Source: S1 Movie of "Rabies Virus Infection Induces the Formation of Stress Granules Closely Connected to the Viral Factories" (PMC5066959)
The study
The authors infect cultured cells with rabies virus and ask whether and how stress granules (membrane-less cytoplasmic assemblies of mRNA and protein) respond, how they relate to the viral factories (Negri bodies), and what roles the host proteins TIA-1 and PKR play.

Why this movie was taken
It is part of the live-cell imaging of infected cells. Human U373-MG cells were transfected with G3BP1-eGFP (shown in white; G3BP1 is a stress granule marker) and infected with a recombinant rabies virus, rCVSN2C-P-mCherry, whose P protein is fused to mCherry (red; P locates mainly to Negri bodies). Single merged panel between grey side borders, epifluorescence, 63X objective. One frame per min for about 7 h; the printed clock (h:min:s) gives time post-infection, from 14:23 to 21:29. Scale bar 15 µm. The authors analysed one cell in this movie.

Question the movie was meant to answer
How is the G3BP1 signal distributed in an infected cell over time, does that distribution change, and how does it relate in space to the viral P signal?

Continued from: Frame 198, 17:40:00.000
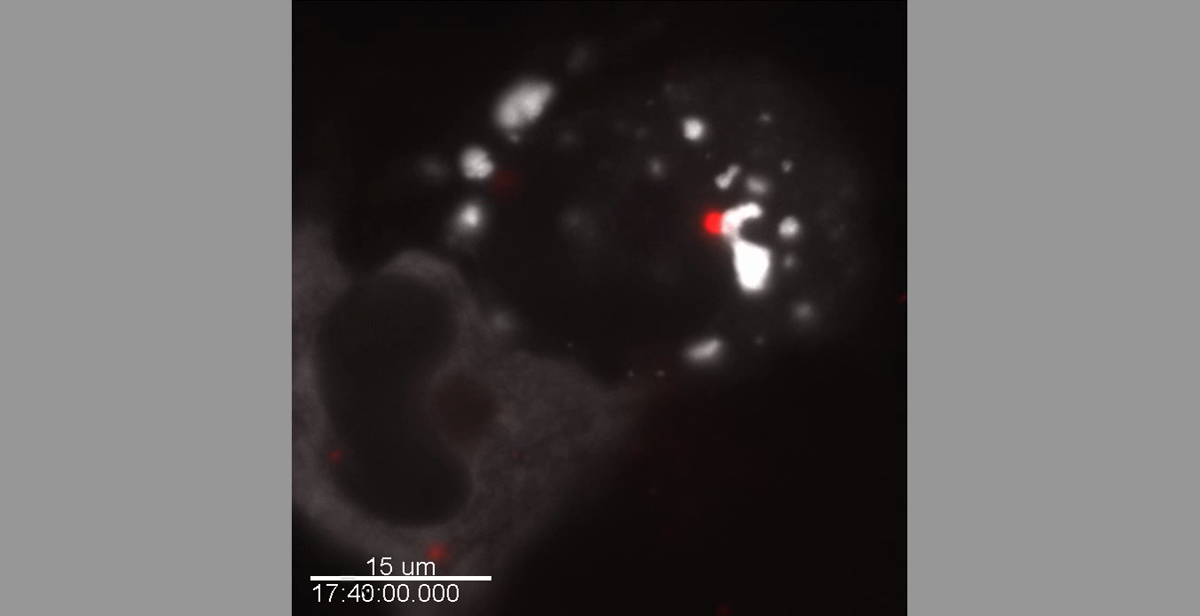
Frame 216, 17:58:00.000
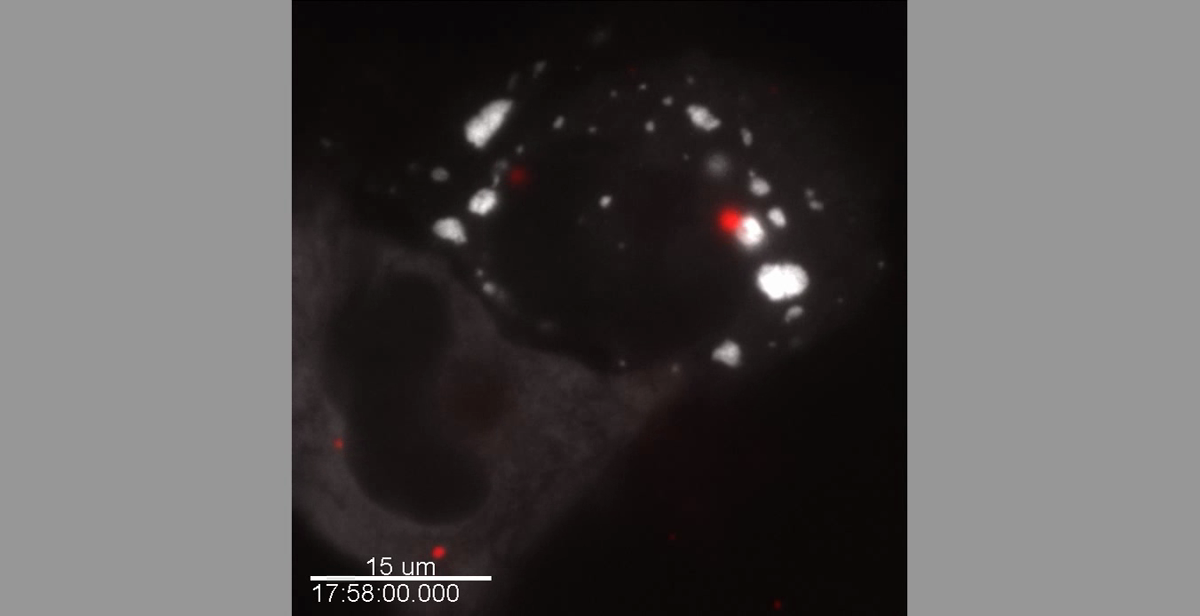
The stress granule arch breaks, but the Negri body keeps its docked partner. The neck to the lower mass is thin at 17:43 and gone by 17:46. The upper arm stays on the viral body and draws up into a compact granule, while the lower mass rounds and moves about 2–3 µm away. Here the Negri body's contact outlasts the link between granules, and the pair then shifts together by roughly 1 µm. This strengthens the case for surface affinity, though a shared pocket beside the nucleus could also hold them. P and G3BP1 stay side by side, unmixed.

At the lower nuclear edge, a granule stretches into a dumbbell at 17:46 and compacts by 17:55, again consistent with pulling and relaxation. The small P focus remains away from the large granules.

At 17:58 the focal plane has probably shifted, so the extra small granules and the hazy Negri body need not mean new assembly or dissolution. The large granules look patchy inside, suggesting uneven composition or incomplete coalescence.

The neighbour's G3BP1 stays diffuse although its infection advances: its larger P focus, sharp at 17:58, carries more than twice the P signal it had in the first half hour. A growing viral body is thus not enough to trigger granules there.

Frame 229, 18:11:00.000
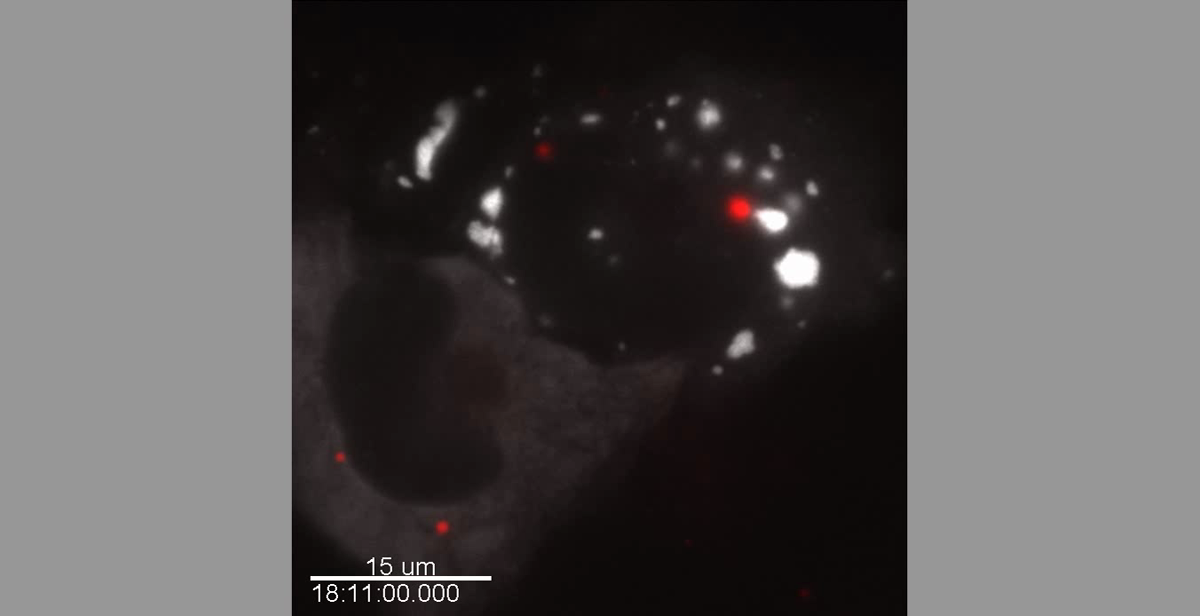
The docked stress granule reshapes without losing the main Negri body. At 17:58 the two lie broadly side by side. By 18:05 the granule has lengthened, and at 18:09–18:11 it tapers toward the viral body while their centres move from about 1.8 to 2.7 µm apart. A contact that narrows to a tip as the bodies separate suggests surface adhesion resisting a pull, although cytoplasmic flow could also shape the granule. P and G3BP1 stay unmixed.

The large lower granule rounds from a lobed body into a compact one by about 18:09, fitting slow, liquid-like relaxation. On the opposite side of the cell, mechanical deformation dominates: the large cap granule stretches into a curved strip as it moves about 4–5 µm outward, and two granules draw close together without visibly merging.

The small P focus slides about 3 µm along the granule-free edge, so viral foci can move independently of large granules. The neighbour keeps both P foci and diffuse G3BP1.

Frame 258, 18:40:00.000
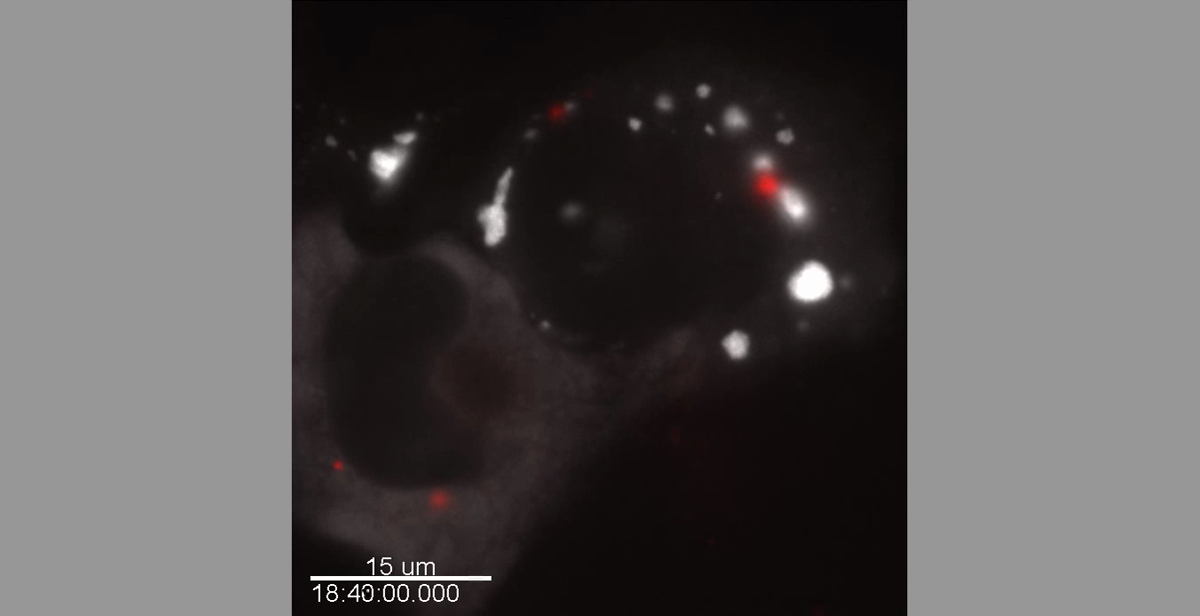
The main Negri body and its docked stress granule travel as a pair, shifting 2–3 µm outward while staying in contact. The tapered granule of 18:11 is compact against the viral body by 18:16, so the stretched contact recoiled rather than broke. A second granule closes in on the opposite side by 18:35, leaving the Negri body in a short chain. Joint movement and recoil favour surface affinity, although flow in a shared channel remains possible. Blurring and overlap limit the view of the interfaces, but P and G3BP1 still appear as separate bodies.

The two granules that had only drawn close on the opposite side merge by 18:21, yet remain elongated and grow a thin extension by 18:40. The large lower granule, by contrast, elongates and then rounds by 18:40, and the outer strip compacts by 18:30. Local squeezing or pulling probably sets which granules can relax. The small P focus slides another 3 µm or so along the granule-free zone and ends beside a small granule.

Granules persist nearly four hours after assembly; the neighbour stays diffuse.

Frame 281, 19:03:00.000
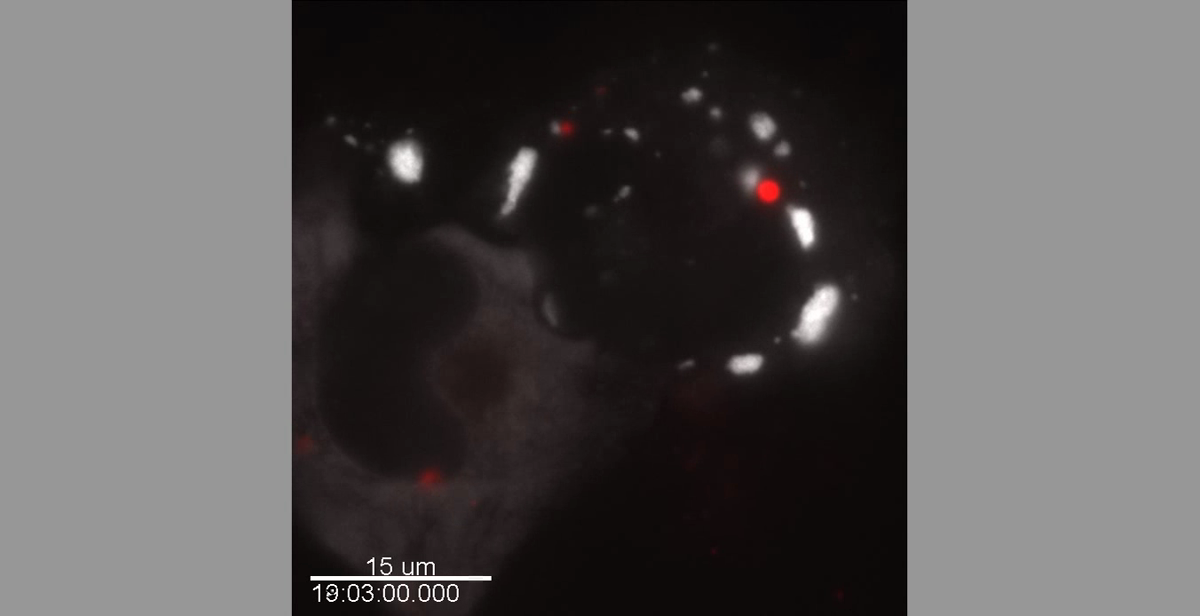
The main Negri body loses its long-lasting stress granule partner: the bright granule docked through more than 90 minutes of reshaping pulls away between about 18:48 and 18:51, leaving a narrow gap that persists at 19:03. Surface affinity, if present, is therefore reversible even after long contact. A dimmer granule stays against the opposite side. As the Negri body sharpens, it is again round, about 2 µm wide, and unmixed with G3BP1.

The released granule narrows, and the large granule below it stretches from nearly round to about 5 µm long, both parallel to the edge of the granule-free, probably nuclear, region. On the other side, the tailed granule compacts by 18:55, then extends into a spindle by 19:03. This alignment suggests squeezing or shear in the perinuclear cytoplasm; the outer granule meanwhile rounds up.

The small P focus trades its neighbour on one side for a granule on the other, which it touches by 18:59–19:03. The neighbouring cell's G3BP1 stays diffuse.

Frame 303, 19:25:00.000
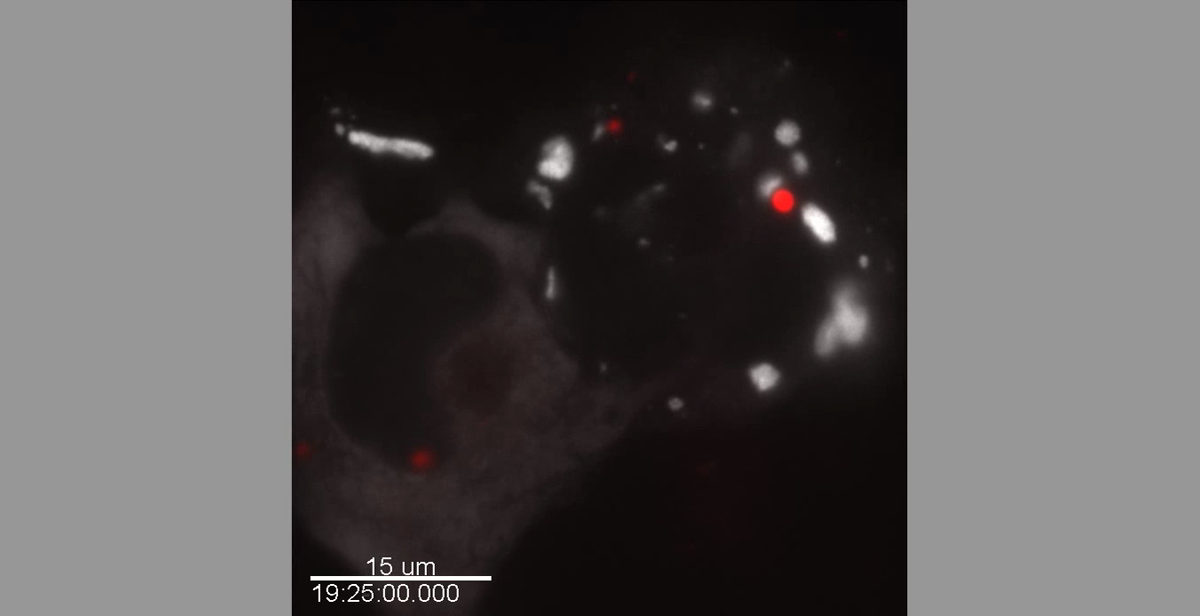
The main Negri body almost regains its former stress granule partner. That granule extends a blunt end toward it between 19:07 and 19:18, closing to touching or nearly so, then straightens and leaves a narrow gap by 19:21–19:25. The dimmer granule on the opposite side never lets go. Repeated approach without lasting capture suggests that any surface affinity is weak and easily overcome by flow or pulling. The viral body stays round, about 2 µm wide and unmixed with G3BP1.

Elsewhere, shape again depends on location. The outer granule, compact at 19:03, is drawn into a rod about 7 µm long, probably squeezed in a thin process. The spindle opposite the main Negri body becomes ragged by 19:07, apparently shedding small pieces along the nuclear edge, and its main part then compacts. The granule at the lower nuclear edge also rounds up, while the large one beside it lengthens and is forked and blurred by 19:25.

The small P focus moves about 4 µm with a small granule beside it, suggesting shared transport or attachment. The neighbour's G3BP1 stays diffuse.

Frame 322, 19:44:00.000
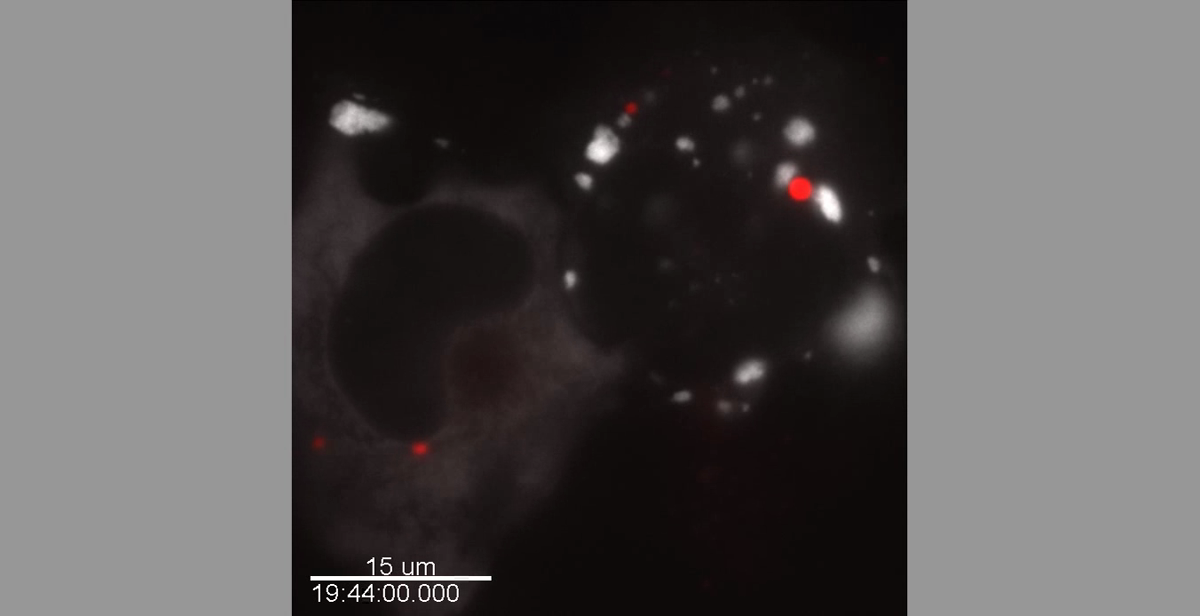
The main Negri body recaptures its former stress granule partner. The granule tapers toward it by 19:31, touches by about 19:35, then shortens while remaining against it or nearly so at 19:44; their centres close from about 3.6 to 2.7 µm. With the dimmer granule still opposite, the viral body is again flanked on both sides. The return about 45 minutes after they parted, with near-contacts in between, favours weak, renewable affinity, although confinement along the perinuclear edge could realign them. P and G3BP1 remain unmixed.

Stress granules still behave like slow, deformable liquids. Two above the Negri body merge into a teardrop by 19:28 and round up by 19:31. The outer rod recoils within about six minutes, leaving a small remnant along its former path, probably as pulling eases. The granule at the lower nuclear edge stretches, bends, grows a tail by 19:41 and compacts by 19:44 with small pieces nearby, suggesting that deformation pinched them off.

The small P focus stays near small granules; the neighbour's G3BP1 remains diffuse.

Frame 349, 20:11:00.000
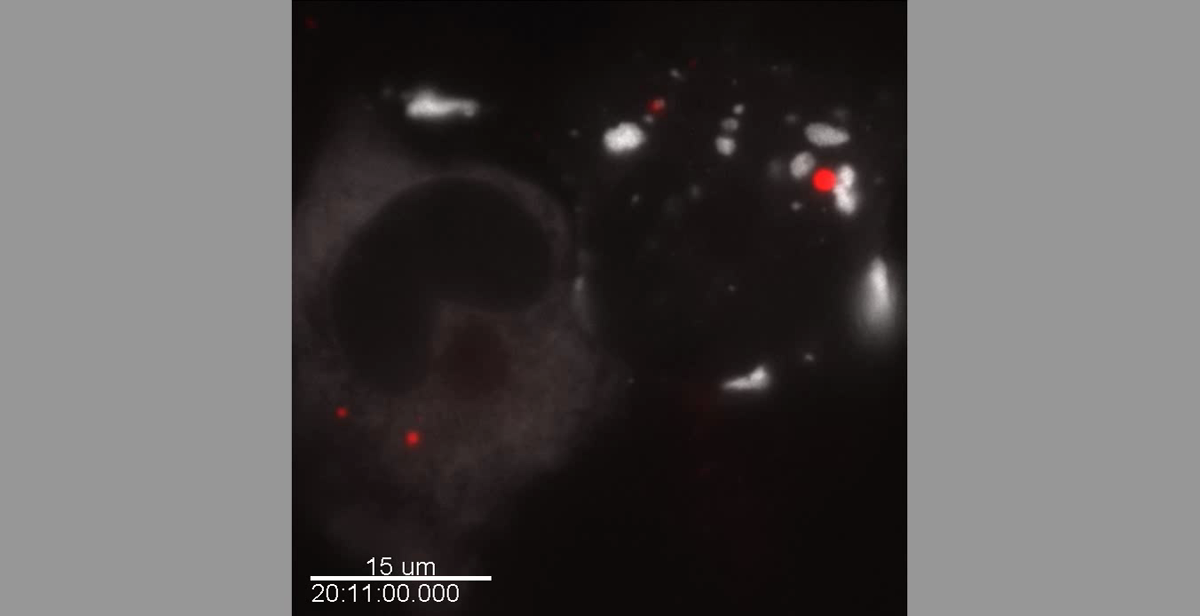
The main Negri body now settles into a broader contact with its former stress granule partner. The granule presses against it by 19:49 and stays there, becoming lobed and beginning to curve around the viral body by 20:11, as their centres close from about 2.7 to 1.9 µm. This looks like partial wetting and favours surface affinity, although crowding could mould the granule too. The dimmer granule on the other side stays close or touching. P and G3BP1 remain unmixed.

Granules also reabsorb neighbours. At the lower nuclear edge, small pieces join the main granule by 19:57; opposite the Negri body, a large granule takes in its satellite by 19:53, then rounds up. The outer granule moves about 6–7 µm toward the cell body, trailing a tail that retracts by 20:07, suggesting inward pulling against drag.

The small P focus overlaps a small granule by 20:11, but projection cannot show mixing. The neighbour's G3BP1 stays diffuse.

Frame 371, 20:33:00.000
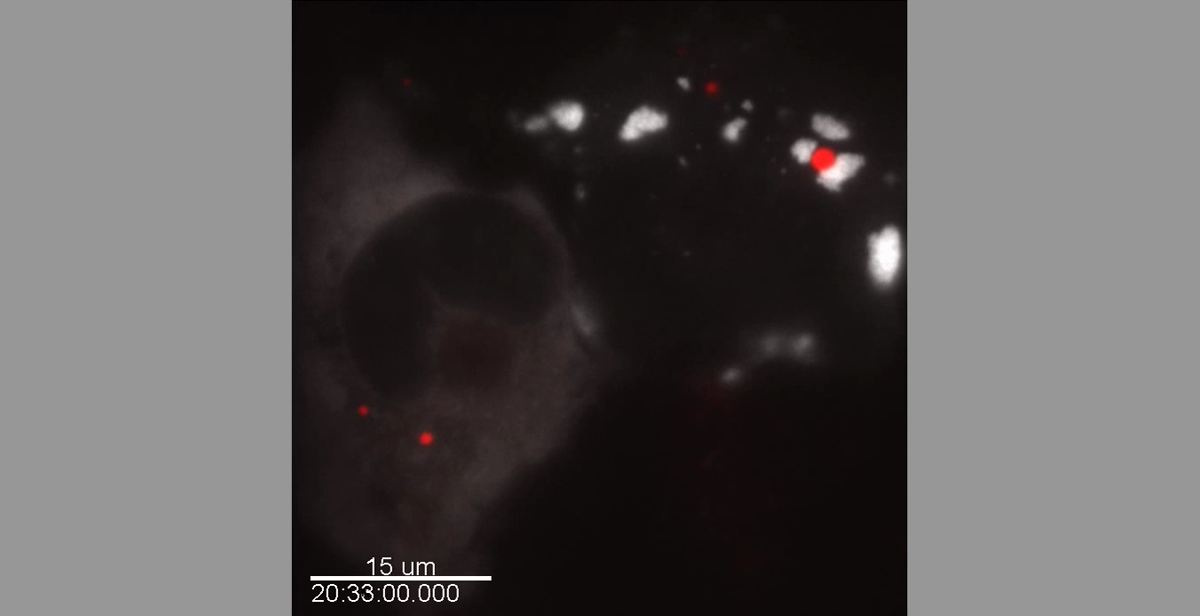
The main Negri body stays wedged between stress granules and travels with them, as the cluster shifts nearly 2 µm outward. Its favoured partner changes from two stacked lobes into a broader mass cupping one side by 20:33, while the granule opposite remains touching or nearly so. Sustained contact through this reshaping supports partial wetting by a weakly attractive surface, though shared confinement could also carry the group. P and G3BP1 remain unmixed.

The granule at the lower nuclear edge is drawn into a thread about 7–8 µm long by 20:22, then breaks into separate beads by 20:29. This resembles surface tension breaking up a liquid thread, probably after pulling or squeezing; later dimming is at least partly defocus. The outer granule moves about 10 µm toward the cell body, stretching into a beaded chain before compacting with a trailing fragment.

The small P focus leaves the granule it overlapped, meets one by 20:26 and separates again by 20:33, so those contacts are transient. The neighbour's G3BP1 stays diffuse.

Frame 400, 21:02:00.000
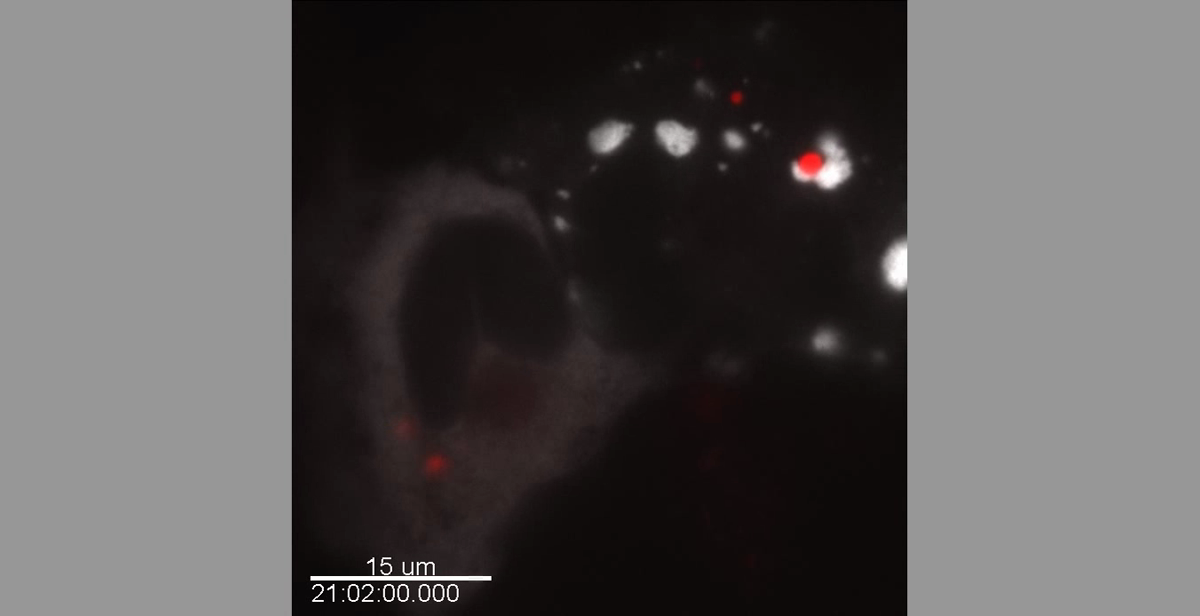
The stress granules around the main Negri body now join into a collar. The upper granule closes in and merges, or at least overlaps, with the favoured partner by 20:57–21:02, while the small granule opposite appears to link with it beneath the viral body. A coalescing granule mass that wraps around the Negri body supports partial wetting, although projection could exaggerate the coverage and crowding could help. The viral body stays round, about 2 µm wide and unmixed with G3BP1.

Breakup at the lower nuclear edge is partly reversed: two beads draw together by 20:38 and form one compact granule by 20:43. The outer granule absorbs its trailing fragment by 20:38, but then sits a few micrometres from its neighbour without fusing. The small P focus stays separate from the large granules.

The neighbouring cell retracts its tapered process and its nucleus narrows from about 18 to 14 µm, probably through a change in adhesion or contractility. Its G3BP1 remains diffuse even so, which suggests this shape change does not itself trigger granules; its P foci blur, probably by defocus.

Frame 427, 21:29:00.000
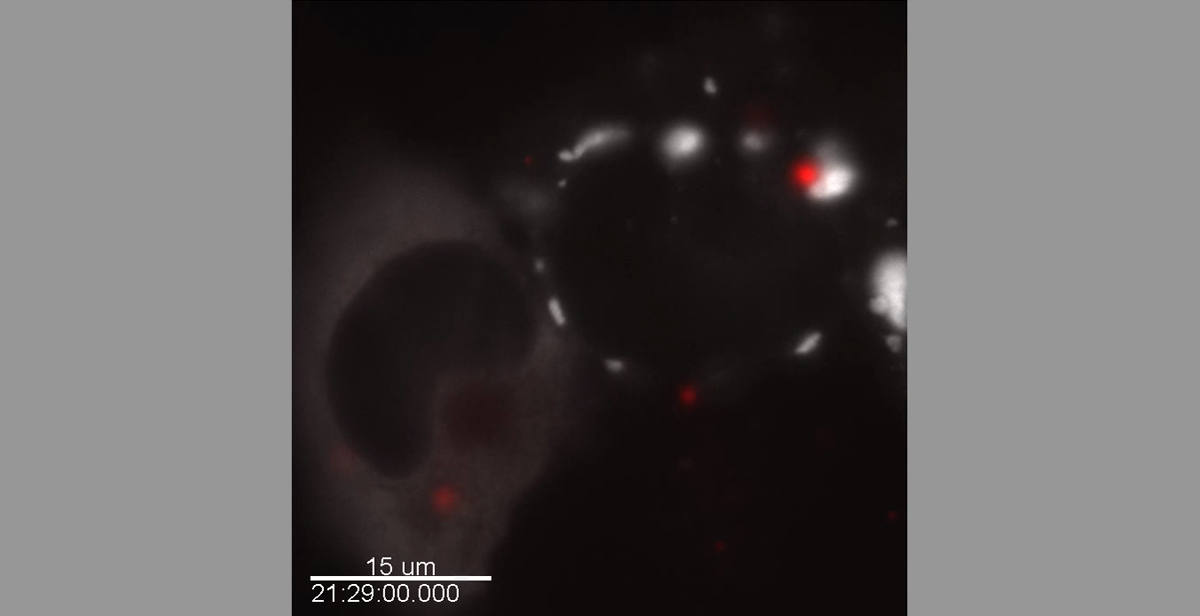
The stress granule collar around the main Negri body opens again. One arm runs beneath the viral body from 21:07 to about 21:20, then draws back by 21:25, leaving a compact mass on one side that still touches it. Wetting is therefore partial and reversible, as expected for weak surface affinity opposed by the granule's own surface tension. Defocus blurs the interface at the end, but P and G3BP1 remain distinct.

The granules now trace one smooth, rounded boundary around the nucleus and the juxtanuclear zone in its notch, which still shows faintly within the outline. One granule flattens along this edge into an arc about 6 µm long, probably squeezed in thin cytoplasm, while the large granule at the edge of the view gains a small lobe. The P focus sharpening beyond the lower nuclear edge tops a dim, P-positive patch that lacks G3BP1-eGFP. It therefore probably belongs to a third, untransfected infected cell, and it probably came into focus rather than formed.

The neighbour's nucleus broadens to about 17 µm and shifts away. Its cytoplasmic P signal has risen over the movie, yet G3BP1 stays diffuse. Granules have persisted for nearly seven hours, so the stress response does not resolve here, and the factory coexists with it.

